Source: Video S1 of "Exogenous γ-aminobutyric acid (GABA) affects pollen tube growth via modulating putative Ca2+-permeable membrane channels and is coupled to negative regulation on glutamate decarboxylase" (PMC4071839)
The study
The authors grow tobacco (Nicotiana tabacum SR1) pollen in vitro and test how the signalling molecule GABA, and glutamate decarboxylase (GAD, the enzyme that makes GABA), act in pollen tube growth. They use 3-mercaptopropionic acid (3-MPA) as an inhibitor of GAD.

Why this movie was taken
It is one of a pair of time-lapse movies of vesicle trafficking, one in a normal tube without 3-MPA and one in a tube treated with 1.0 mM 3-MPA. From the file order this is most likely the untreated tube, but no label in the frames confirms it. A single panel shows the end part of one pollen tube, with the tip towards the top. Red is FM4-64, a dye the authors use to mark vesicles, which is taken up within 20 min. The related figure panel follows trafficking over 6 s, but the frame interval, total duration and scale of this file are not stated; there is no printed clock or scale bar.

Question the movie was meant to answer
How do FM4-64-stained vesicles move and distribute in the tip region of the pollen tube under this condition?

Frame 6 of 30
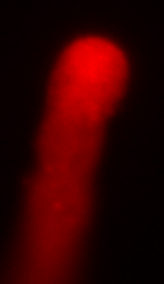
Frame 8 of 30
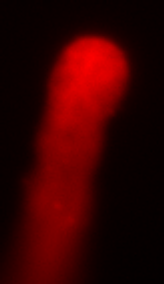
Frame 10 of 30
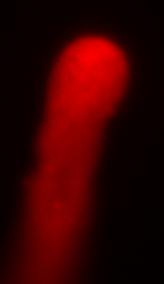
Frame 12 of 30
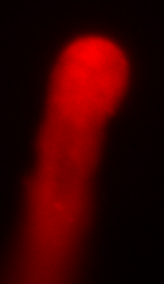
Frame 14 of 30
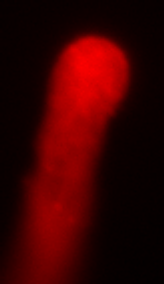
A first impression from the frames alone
The tail changes side in an order that could be one lane turning around the tube axis. Seen: the tail lies on the flank opposite the notch in frames 7-9, moves through the middle in frames 12-14, fills the notch side in frames 18-21, and is back on the flank opposite the notch in frames 26-27 and 30. In frames 23-26 the pool forms oblique bands across the dome. Established: the usual angiosperm pattern is a reverse fountain with a roughly axial vesicle cone. Inference: the earlier notes call this a wandering route. The order (one flank, middle, other flank, first flank again) also fits a single return lane that precesses or spirals around the tube axis, seen in one optical plane. A lopsided single vortex or random switching between actin bundles would also fit. Only about one full circuit is present, and frame 23 already shows a lobe away from the notch, so regularity is unproven.

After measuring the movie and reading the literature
Dye tail swings sideways; no proof of rotation
In one pollen tube that is swollen and barely growing, the rear of the dyed vesicle pool crosses once from one side to the other and then swings weakly back, which is too short and too irregular a record to show that a lane turns around the tube.

The decisive test, following the tail through depth over many circuits, cannot be run on a single-plane movie with no clock and no actin marker. What follows concerns 1 tube.

FM4-64 marks the vesicle pool at a tobacco pollen tube tip. The reader saw its rear change sides and proposed a lane turning around the tube axis. One crossing is real. With the tube straightened, the notch/opposite log ratio (x100) 45-85 px behind the tip falls to -16 in frames 8-9, is near -2 in 13-15, and reaches +15 in frame 19, against noise of about 0.1 and drift within about 1 px. The return is weak, -5 to -7 in frames 26-27, limited to rows 83-123 while rows behind lie on the other side; frame 30 is mixed. Frames appear individually contrast-stretched, so brightness changes in frames 19 and 29 are partly display; side ratios are not.

Rotation is not supported. The best sinusoid explains 59% of variance in this band, and correlated noise does as well in 43% of trials. Neighbouring rows change together without the delay a helical lane should give. Some evidence runs the other way: the crossing is smooth, and the dome band fits a sinusoid at 75%, which noise matches in 2% to 12% of trials depending on its assumed correlation, before correcting for several bands. The test also misses a noisy rotation. Rotation is therefore unproven, not excluded.

The companion gives limited help. It shows lateral shifts as large as these, but when I re-measured its edges they were mainly one right-to-left drift in a growing tube, and a swing I first saw at frames 19-22 was not reproduced. It shows that lateral displacement is not special to this tube; it does not repeat the ordered sequence.

The files are probably in the opposite order to that assumed. This tube is bulbous and advances about 1 px, the companion is slender and advances 20.7 px. Figures 7 and 6 show the same contrast between 3-MPA and control. I infer, at about 90%, that this is Video S2. The paper describes vesicle direction in such tips as random and their actin as disorganised, so a fixed axial fountain is the wrong reference.

Other treatments or mutants that disturb tip actin also disperse the cone. I found no rotating lane in passages read; Parton et al. 2003 remains unread. Best reading: irregular wandering (70%), over a vortex (13%) or axial rotation (7%). Cause untested.

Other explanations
1. One lane precessing around the axis (about 7%). For: order opposite-middle-notch with a smooth pass; dome band fits a sinusoid moderately well. Against: 1 incomplete circuit, weak return, main band no better than correlated noise, no axial delay, opposite sides at different depths in frames 25-27. Near and far sides cannot be told apart.
2. Lopsided or alternating vortex in the bulb (about 13%). For: the dome follows the subapex by about 2 frames (r about 0.7); oblique bands cross the dome. Against: block matching gave no consistent direction, but that test was uninformative.
3. Fixed cone drifting through focus, or specimen movement (about 7%). For: single plane; focus was not measured directly. Against: drift within about 1 px, and the side ratio reverses sign.
4. Display artefact alone (about 3%). For: per-frame stretch. Against: scaling cannot change a side ratio; offset tests.

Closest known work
Nearest opened: PMC4071839 (source). Same movies, already described as reverse fountain versus random direction in swollen tips. Left as new: only a measured order of sides in 1 tube.
PMC4692408 (passages opened): inhibitors break actin in Picea pollen tubes and FM4-64 becomes dispersed instead of reverse V; similar inhibitor effect, no side order.
PMC6258422 (passages opened): formin mutants lose a clear inverted-V cone; different cause, no lateral swing described in the passages read.
PMC7744591 (passages opened): explains reverse fountain and V-shaped cone by actin; no rotating lane in the passages read.
PMC6321563 and PMC4844360 (passages opened): reviews of actin bundles and endocytosis; reverse fountain, no rotating lane found.
PMC3095309 (passages opened): tobacco, FM4-64 co-labelling; its asymmetry is apex versus flanks. It cites Parton et al. 2003, 'regular periodic membrane trafficking events in the absence of apical extension', an unread lead not found in the search.
PMC4322846 (passages opened): only helical hit was cellulose.

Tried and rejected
Tail brightness as a pulse signal: confounded by per-frame stretch. Block matching: inconsistent, often at the search limit, uninformative. Periodicity in the main band: no better than correlated noise, power checked. Axial delay of a helical lane: not found. Peak-position tracking: small and often edge-dominated. Companion as a clean repeat of the swing: withdrawn; result depends on edge definition and is dominated by drift (detrended SD 0.061-0.094 against 0.073 in the main tube).

